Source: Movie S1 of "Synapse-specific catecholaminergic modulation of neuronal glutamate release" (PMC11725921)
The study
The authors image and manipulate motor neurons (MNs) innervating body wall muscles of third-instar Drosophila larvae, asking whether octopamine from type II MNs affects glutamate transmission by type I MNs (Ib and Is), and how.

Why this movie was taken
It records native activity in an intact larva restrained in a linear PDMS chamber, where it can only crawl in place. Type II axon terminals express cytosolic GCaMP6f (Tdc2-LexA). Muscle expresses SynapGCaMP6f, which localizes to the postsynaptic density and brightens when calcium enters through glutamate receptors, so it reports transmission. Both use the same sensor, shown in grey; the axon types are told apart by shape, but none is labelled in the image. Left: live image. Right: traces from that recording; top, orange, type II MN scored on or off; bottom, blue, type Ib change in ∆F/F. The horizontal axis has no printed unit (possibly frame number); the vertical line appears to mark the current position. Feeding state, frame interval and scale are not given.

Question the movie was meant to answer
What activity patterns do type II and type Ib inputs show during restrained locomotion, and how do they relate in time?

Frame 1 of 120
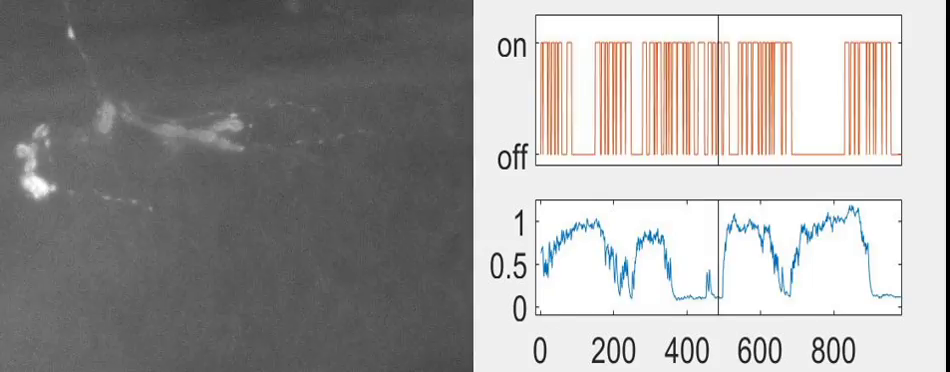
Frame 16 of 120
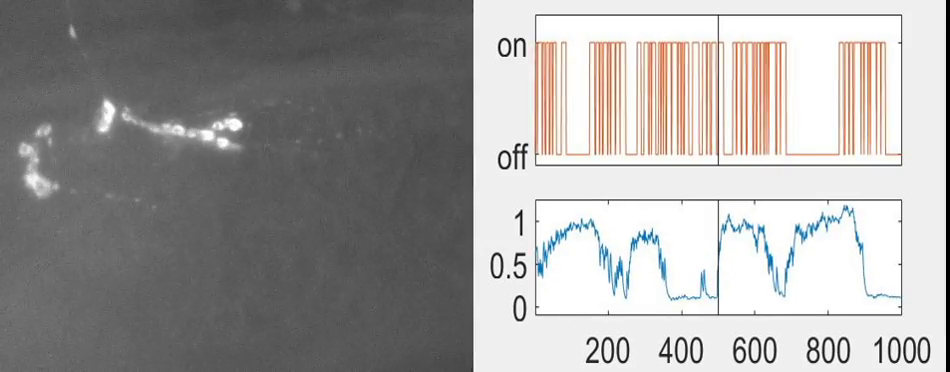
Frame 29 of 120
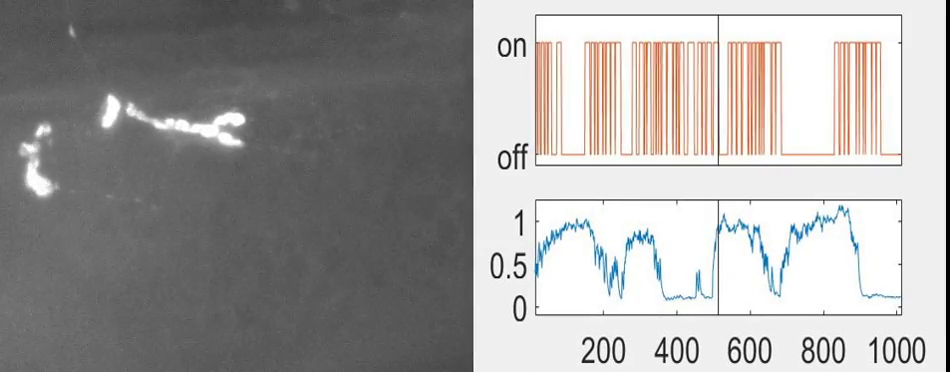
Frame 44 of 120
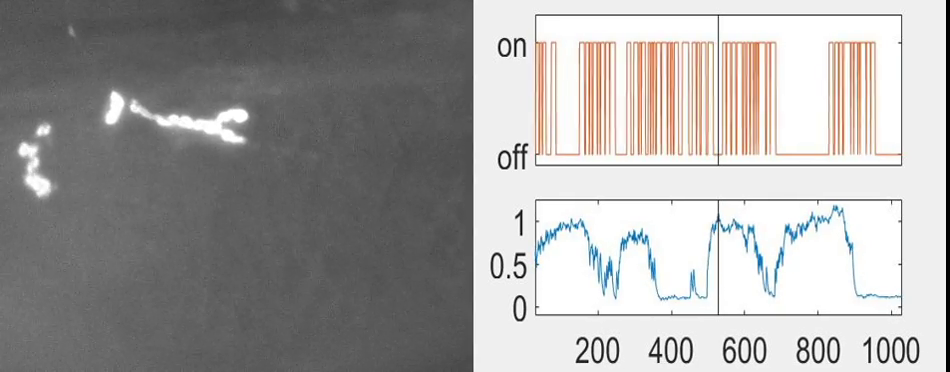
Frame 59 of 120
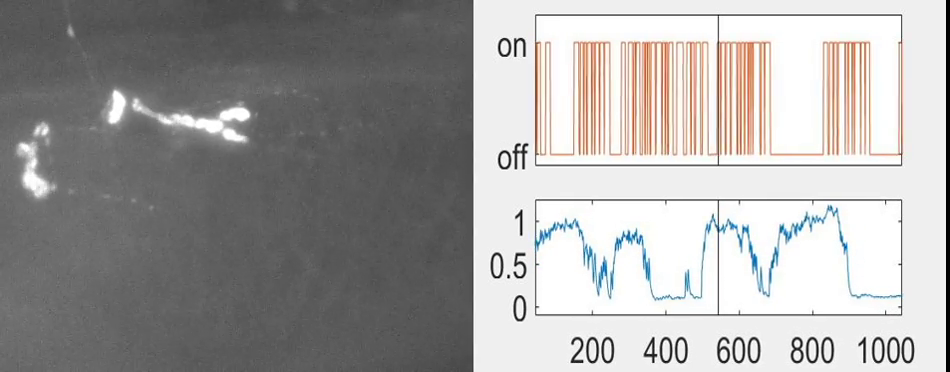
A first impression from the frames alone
All four plotted Ib burst terminations fall inside type II epochs, each of which began before the Ib decline. Seen in the traces (approximate readings): type II epochs start near 150, 275, 540 and 830. The Ib signal then falls at about 190-250, 340-370, 620-680 and 870-900, with type II still cycling each time. Ib recoveries near 250, 500 and 690 come close to the end of a type II epoch. The notes stress pauses near Ib upstrokes, but not this consistent order at burst ends. Inference: a central cycle may recruit type II late in each Ib burst and carry it through the offset. Alternatively, octopamine building up over tens of frames may help end transmission; from other work, fly octopamine receptors can be excitatory or inhibitory. Caveats: type II is on for most of the recording, so four of four could easily be chance. The lags vary, and type II also pauses near 960-1030 with no Ib recovery.

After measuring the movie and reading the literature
Octopamine firing at burst ends: likely chance
In one fly larva the modulatory (octopamine) nerve was active each of the four times the muscle-driving input wound down, but chance alone gives that 12-23% of the time, and in the paper's four plotted larvae more than half of such endings fell while the modulatory nerve was silent.

Larval body-wall muscles receive glutamate from type I motor neurons and octopamine from type II motor neurons. The first reader noticed that all four Ib bursts in one plotted recording ended while type II was still firing, and suggested that type II is recruited late in each burst or helps end it. The decisive tests (raw traces from many larvae, silencing type II and timing Ib bursts) cannot be run here, so cause is untested.

The observation is accurate for the plot. Ib falls at about 165-215, 335-365, 625-655 and 870-903, 4 of 4 inside a type II epoch that began 0.9-4.6 s earlier (50 ms per unit inferred). The live image covers only positions 484-603, so none of the four falls is seen directly. In that window the scoring is sound: type II beads vanish in the scored pause and return in place.

The inference does not follow. Type II epochs fill 71% of the trace, and circular shifts reproduce 4 of 4 in 12% of cases for whole falls and 23% for midpoints.

Fig 1B gives an independent check. I transcribed its four starved larvae by eye. Of 50 Ib falls, 28-29 lie in type II silences of at least 4 s, about 18 expected (p about 0.001). So endings during silence are common, which the first reader named as refuting. The excess is significant in 2 of 4 larvae (3 and 4) and at chance in larvae 1 and 2. The other 21-22 falls were not in such silences, and the 4 s criterion is coarser than the movie's epochs. Fig 1B therefore shows that the rule is not general; it does not prove its opposite.

Mechanistically, an octopamine brake is unlikely: the paper finds octopamine potentiates Ib release through OAMB and Unc13A and that inhibiting type II reduces locomotion, although its release measurements are minutes long.

The authors report type II firing before and/or during Ib bouts and test the 8 s before onset; I found no offset analysis in what I read. In stick insects, octopaminergic efferents oscillate without fixed phase to motor bursts, so variable coupling is not surprising.

Conclusion: a correct reading of one trace, most likely a coincidence. The reverse pattern, type II stopping around an Ib burst, appears in 2 of 4 larvae but by different measures, with uncorrected tests, one post-hoc window and no movement control. I rate it 0.25. The 12 larvae of Fig S1c were seen but too coarse to count.

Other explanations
1. A central pattern recruits type II late in each Ib burst and carries it through the offset. Probability 0.1. For: 4/4 here. Against: within chance; in larva 4 of Fig 1B several Ib bursts start and end after a dense type II epoch has stopped. Untested: central recordings.
2. Octopamine builds up and helps end transmission. Probability 0.03. Against: the paper shows octopamine potentiates Ib release through OAMB/Gq/Unc13A and type II inhibition reduces locomotion. Caveat: release was measured after about 10 min in octopamine, so a seconds-scale effect at burst end is untested.
3. Scoring artefact. Probability 0.07. In the filmed window unlikely: most beads vanish and return in place. Untested at the four falls and in Fig 1B, where contraction at an Ib peak could hide the thin axon.

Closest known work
Nearest opened: PMC11725921 (source). Same preparation and traces; reports type II activity before or during Ib bouts. Differs: onset only in what I read.
PMC6108493 (stick insect, passages opened): calcium imaging of octopaminergic efferent DUM neurons and leg motor neurons; DUM oscillations were not phase-locked to motor bursts, and the authors infer independent central drive. Differs: pilocarpine-driven leg system.
PMC5867341 (passages opened): cites DUM subpopulations differentially recruited or switched off in motor programmes, and octopamine speeding muscle relaxation. Differs: mainly structure, no burst-offset timing in the passages read.
PMC4637366 and PMC8134441: search abstracts only, not opened; larval fictive waves and a muscle-relaxation circuit.
Left as new: nothing for the claim as written. Type II state at Ib burst end was not described in what I read, but only the weak reverse pattern in novel_case remains.

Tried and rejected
Cross-correlation of type II epoch state with Ib over +/-150 units: weak (-0.33 to 0.16), uninformative with about four cycles. Fig S1c: not transcribed, too coarse. Whole-image registration gave shifts up to about 8 px near the Ib upstroke, possibly brightness-driven, so I used local bead maxima. Ib peaks in silences of 4 s or more: larva 1 10/12 (p = 0.13), larva 2 3/16 (p = 0.98), larva 3 2/5 (p = 0.16), larva 4 10/17 (p = 0.002). Peaks near silence starts: positive only in larva 2. Individual on/off bouts are too narrow in the plot to count, so only epochs were used. Jitter was applied to fall times only, not silence edges.

